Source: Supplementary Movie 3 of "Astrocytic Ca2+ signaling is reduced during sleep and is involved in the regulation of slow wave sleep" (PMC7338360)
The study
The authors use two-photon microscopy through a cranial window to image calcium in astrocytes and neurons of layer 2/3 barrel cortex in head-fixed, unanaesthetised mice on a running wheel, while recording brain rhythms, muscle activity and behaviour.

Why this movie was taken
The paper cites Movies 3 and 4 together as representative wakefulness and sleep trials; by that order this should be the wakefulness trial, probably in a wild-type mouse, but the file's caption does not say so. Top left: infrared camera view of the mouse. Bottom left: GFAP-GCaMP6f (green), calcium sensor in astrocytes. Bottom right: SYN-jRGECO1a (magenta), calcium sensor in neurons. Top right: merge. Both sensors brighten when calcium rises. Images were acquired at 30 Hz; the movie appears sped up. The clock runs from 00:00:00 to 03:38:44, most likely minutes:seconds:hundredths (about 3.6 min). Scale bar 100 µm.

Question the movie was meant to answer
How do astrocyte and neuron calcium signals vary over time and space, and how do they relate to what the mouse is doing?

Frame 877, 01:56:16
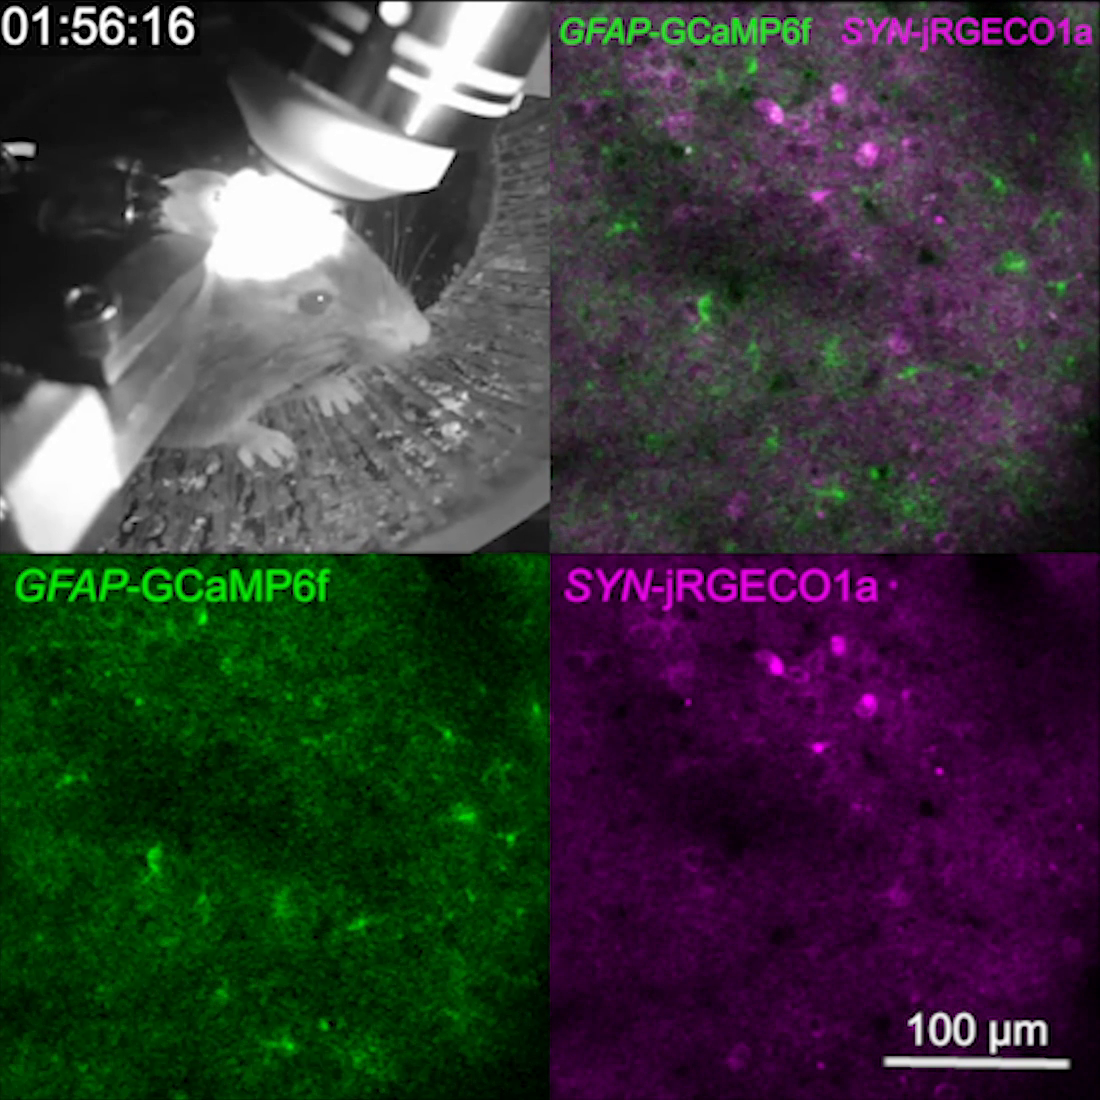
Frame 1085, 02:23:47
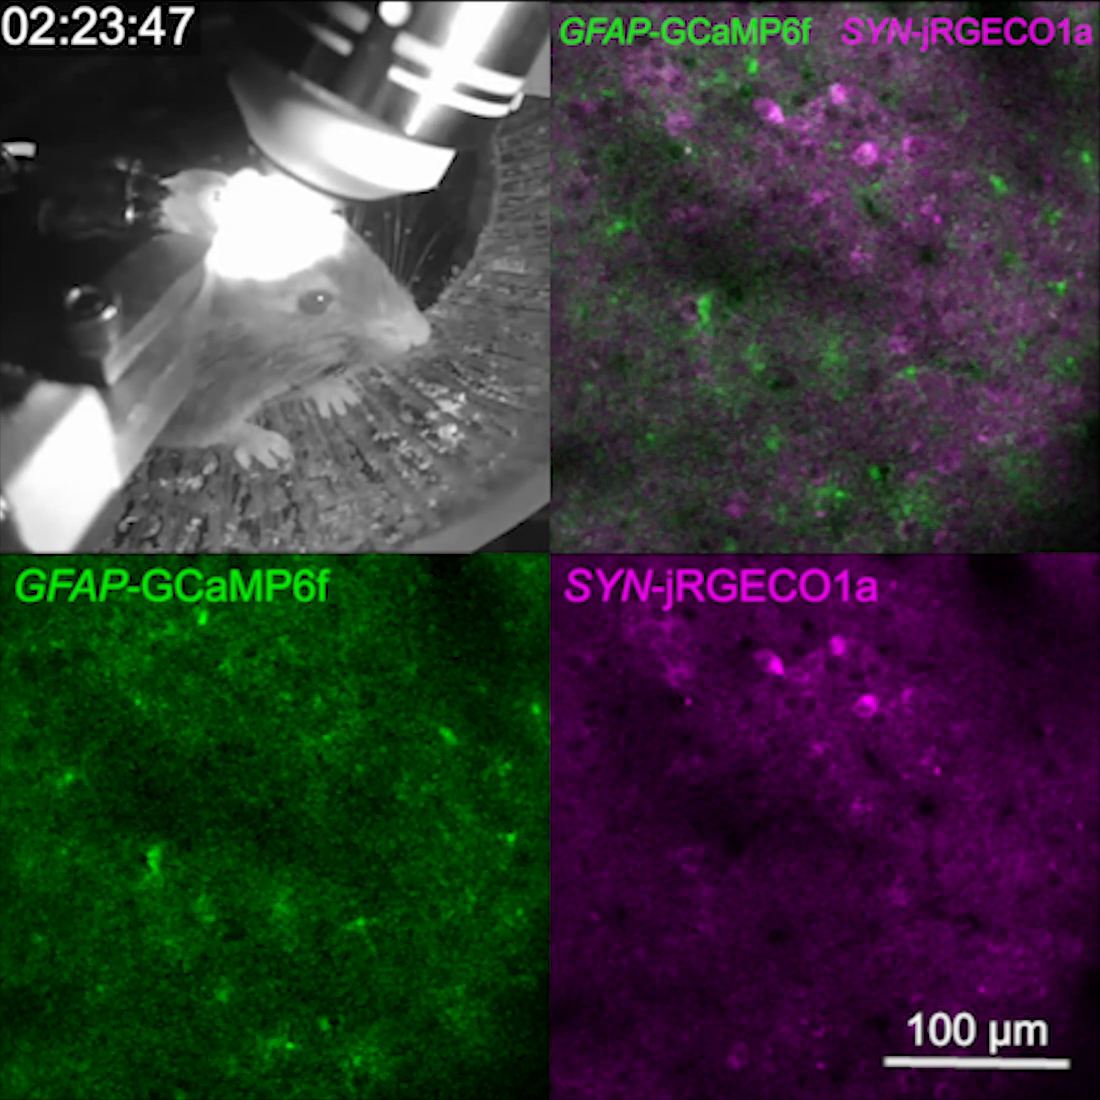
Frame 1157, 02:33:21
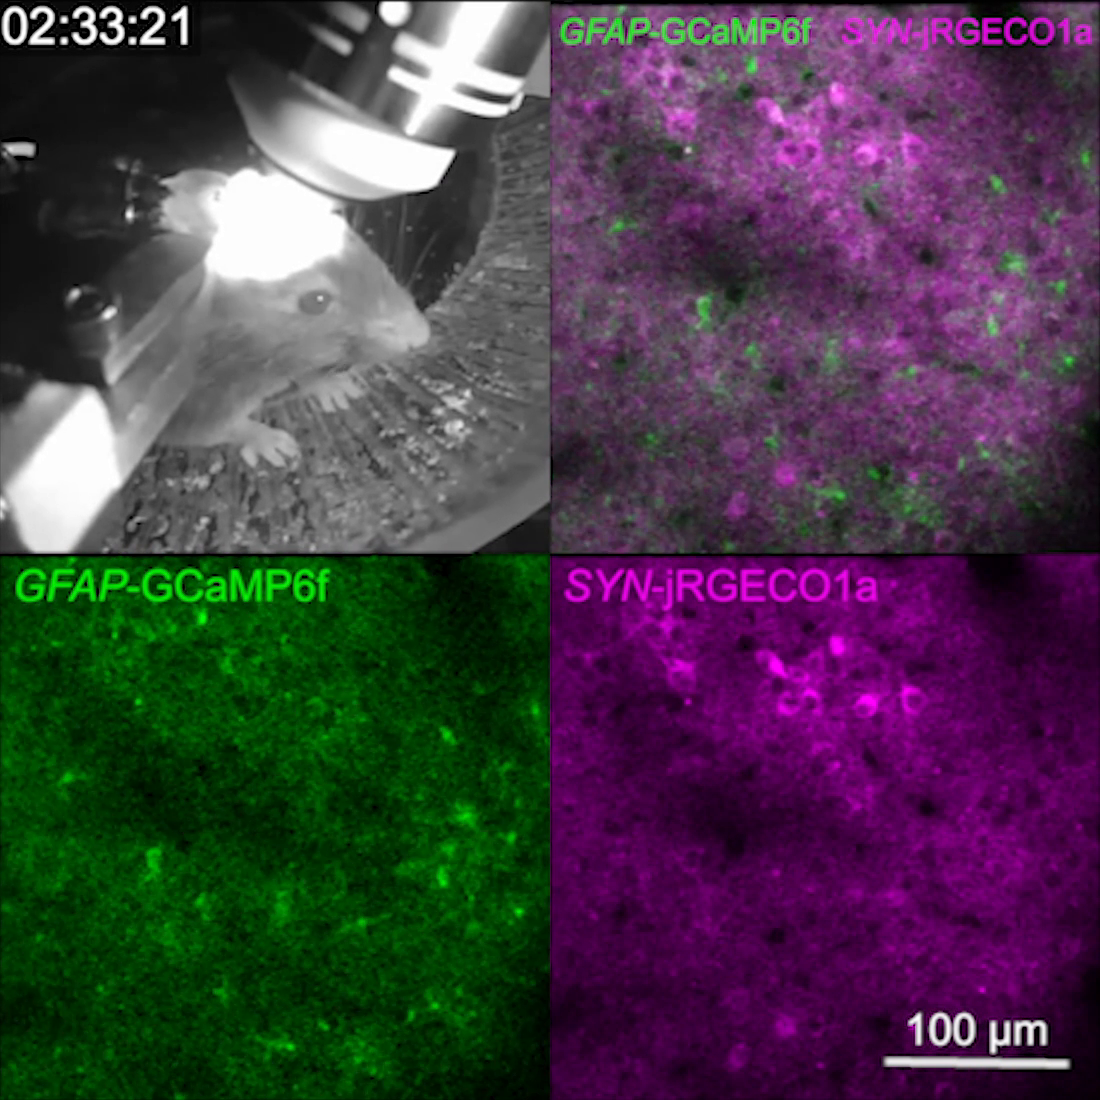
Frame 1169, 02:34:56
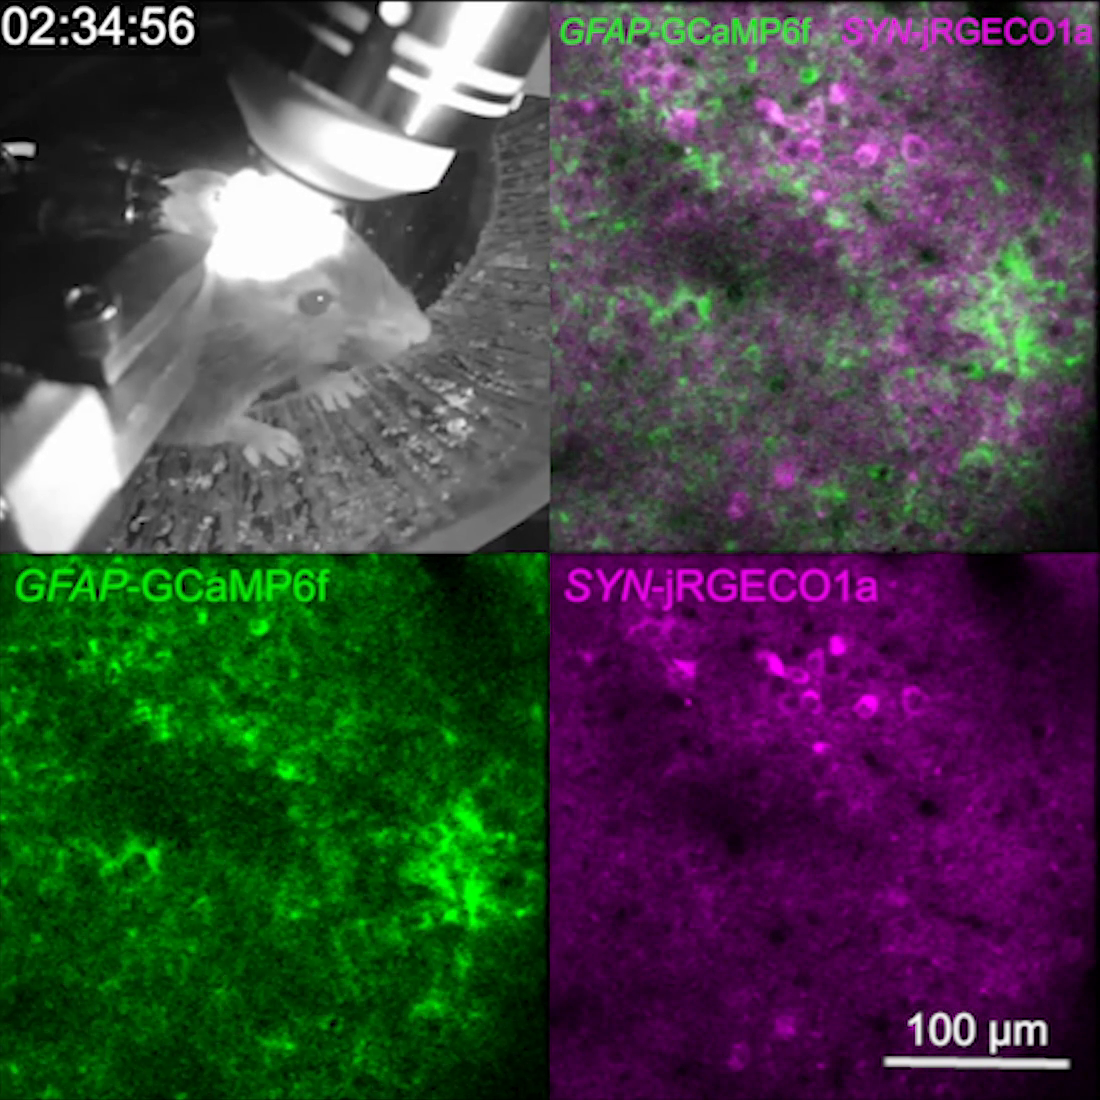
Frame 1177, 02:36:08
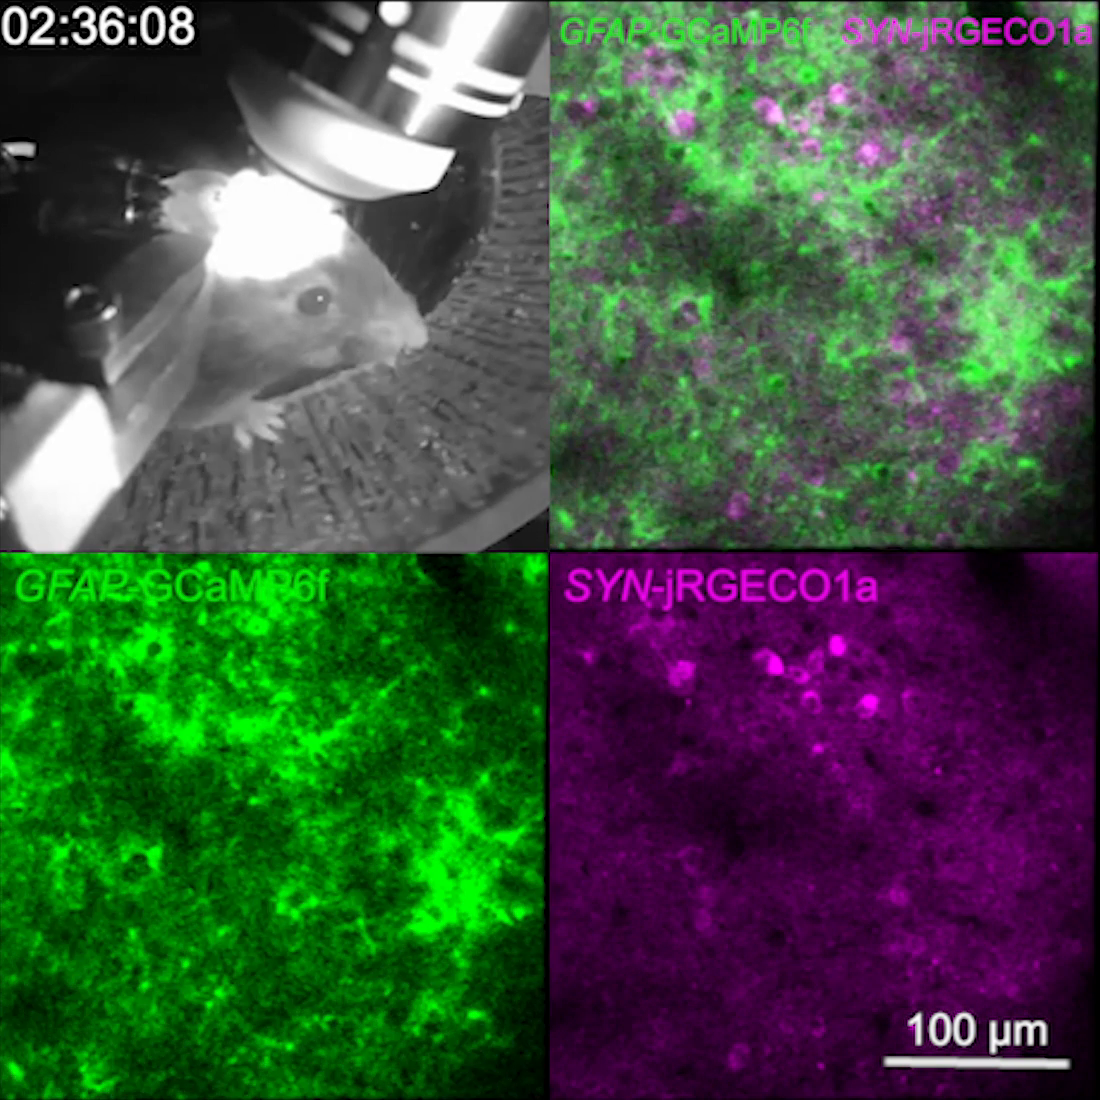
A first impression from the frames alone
The site of the isolated event at 113-126 s matches one of the first sites of the field-wide event. Seen: the single patch that brightens at frame 877 while the rest of the network is quiet lies, by comparison of close-ups, at almost the same place as one of the first patches to rise at frame 1157. The same edge region is also active in the partial responses near frames 471 and 613-625, and a compact profile remains visible there after the large event (frames 1217-1272). Inference: this astrocyte, or a microdomain in it, may be unusually excitable, through high IP3 sensitivity, fuller stores or denser noradrenergic input, and so fire alone at rest and lead when the network is driven. Local events would then predict network leaders.

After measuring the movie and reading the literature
One astrocyte spot fires alone and often leads
In one awake-mouse recording, one cell-body-sized astrocyte spot that lit up by itself while the animal sat still was also among the first places to brighten in three of four wider astrocyte responses, but not in the fourth, and most other such spots did not lead.

Astrocytes in an awake mouse mostly stay dim and brighten across the field when the animal is aroused or runs. Is a spot that fires alone at rest also where such a response begins?

For one spot the coincidence is real. Between about frames 850 and 950 (roughly 14 s) one soma-sized patch near the right edge doubles in brightness while everything else stays flat. The mouse is still until after the peak, the neuronal channel does not change locally, and the image does not shift. The same profile brightens at 1147-1153, with at most 0.2% of sites ahead of it across thresholds, including thresholds scaled to each site's own peak. A second seed, about 30 µm away, follows within about a second.

The evidence against is also clear. The patch is in the earliest 2% in three of four responses, but in the response at 583-645 it is ordinary, with 14-36% of the field ahead. Its early rise at 385 begins before the wheel moves, and may be another isolated event; then the count is two of three.

Does the rule generalise? I tested all 22 isolated quiet-time sites. They were recruited earlier on average than brightness-matched random sites in three of four responses, even without the top spot, but only two to six of 22 were in the earliest 5%, against about one expected. The p values are optimistic because the null ignores cell structure. In Movie 4, a different field through sleep and awakening, 43 sites gave a trend only (5 of 43 against 2.5, p 0.10), and the two strongest did not lead. So 'this spot is recurrently excitable and often early' is supported; 'local events predict network leaders' is a weak tendency in one field.

Onset order is partly conserved between responses (rank correlation 0.35-0.43 in three of four pairs), independent of baseline, amplitude and position. That fits stable local differences in threshold or input. Lower IP3 threshold, fuller stores and denser noradrenergic input are all inference; nothing here separates them or shows the patch recruiting neighbours.

The paper plots overlap of active areas, onset averaged over the field and event size at transitions, but I found no onset map. In print, Rupprecht et al. show that hippocampal astrocyte regions keep consistent delays and that single astrocytes fire locally, with processes early and somata late. This is a cortical instance of known consistent timing, plus a small lead: a quiet-time event can mark an early site.

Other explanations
1. Chance reuse of one early site, about 20%. For: pairing found post hoc, E3 contrary, Movie 4 negative. Against: torus-shift p 0.003 (E1), 0.03 (E2), below 1/300 (E4) for the top site, all concerning one site; and 21 other sites still rank early in 3 of 4 responses.
2. Heterogeneous local input (noradrenergic or synaptic) rather than cell excitability, about 20%. For: conserved onset order. Unresolved: no local red change, but red does not report noradrenaline. Not separable here from the preferred reading.
3. Detectability (brighter or more responsive sites cross first), about 4%. Baseline is at the 89th percentile, but the lead survives peak-normalised thresholds and the spot can be late in E3.
4. Focus shift or movement, about 1%. Shifts at most 0.1 px, neighbours steady, peak precedes the movement.
5. Within rival 1 or the main reading: the E1 'lead' is another isolated event of the spot, rising from 385, about 1.2 s before wheel motion, and falling while the field rises. The paper finds astrocyte onset after movement in most wake transitions, which favours this.

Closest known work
Nearest, PMC11089000 (Rupprecht 2024; passages opened): in mouse hippocampus, single-astrocyte local events occur apart from global ones, and each region's delay to global activity varies between regions but is consistent for a given region. Same: reproducible timing plus local events. Differs: CA1; early regions are distal, somata late; I saw no test of local-event sites as leaders. Left as new: only that link, in one cortical field.
PMC11002016 (multicore fibre, 2024; opened): timing of individual cortical astrocytes is consistent over repeated novel-object encounters; no link to isolated events in the passages read.
PMC10278990 (Fedotova 2023; opened): locomotion signals start in distal processes then reach the soma, opposite to a soma-sized leader.
PMC387267 (Hirase 2004; opened): spontaneous single-astrocyte events and neighbour coordination in anaesthetised rat; no leader test in the passages read.
PMC4632942 and PMC11062919: abstracts only.
PMC7338360 (source, opened): overlap of active areas only.

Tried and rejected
Focus or registration drift: rejected. Neuronal bleed-through or local neuronal burst: rejected. Movement as trigger of the isolated event: none before the peak. Final amplitude explaining the E4 lead: rejected. Baseline, peak or position explaining conserved order: rejected for E1-E4, E3-E4 and E1-E3; partly possible for E2-E4 (0.16 to 0.10). General rule 'local events predict leaders': weak in Movie 3, not confirmed in Movie 4. A check failed with a syntax error and was rerun as a check.

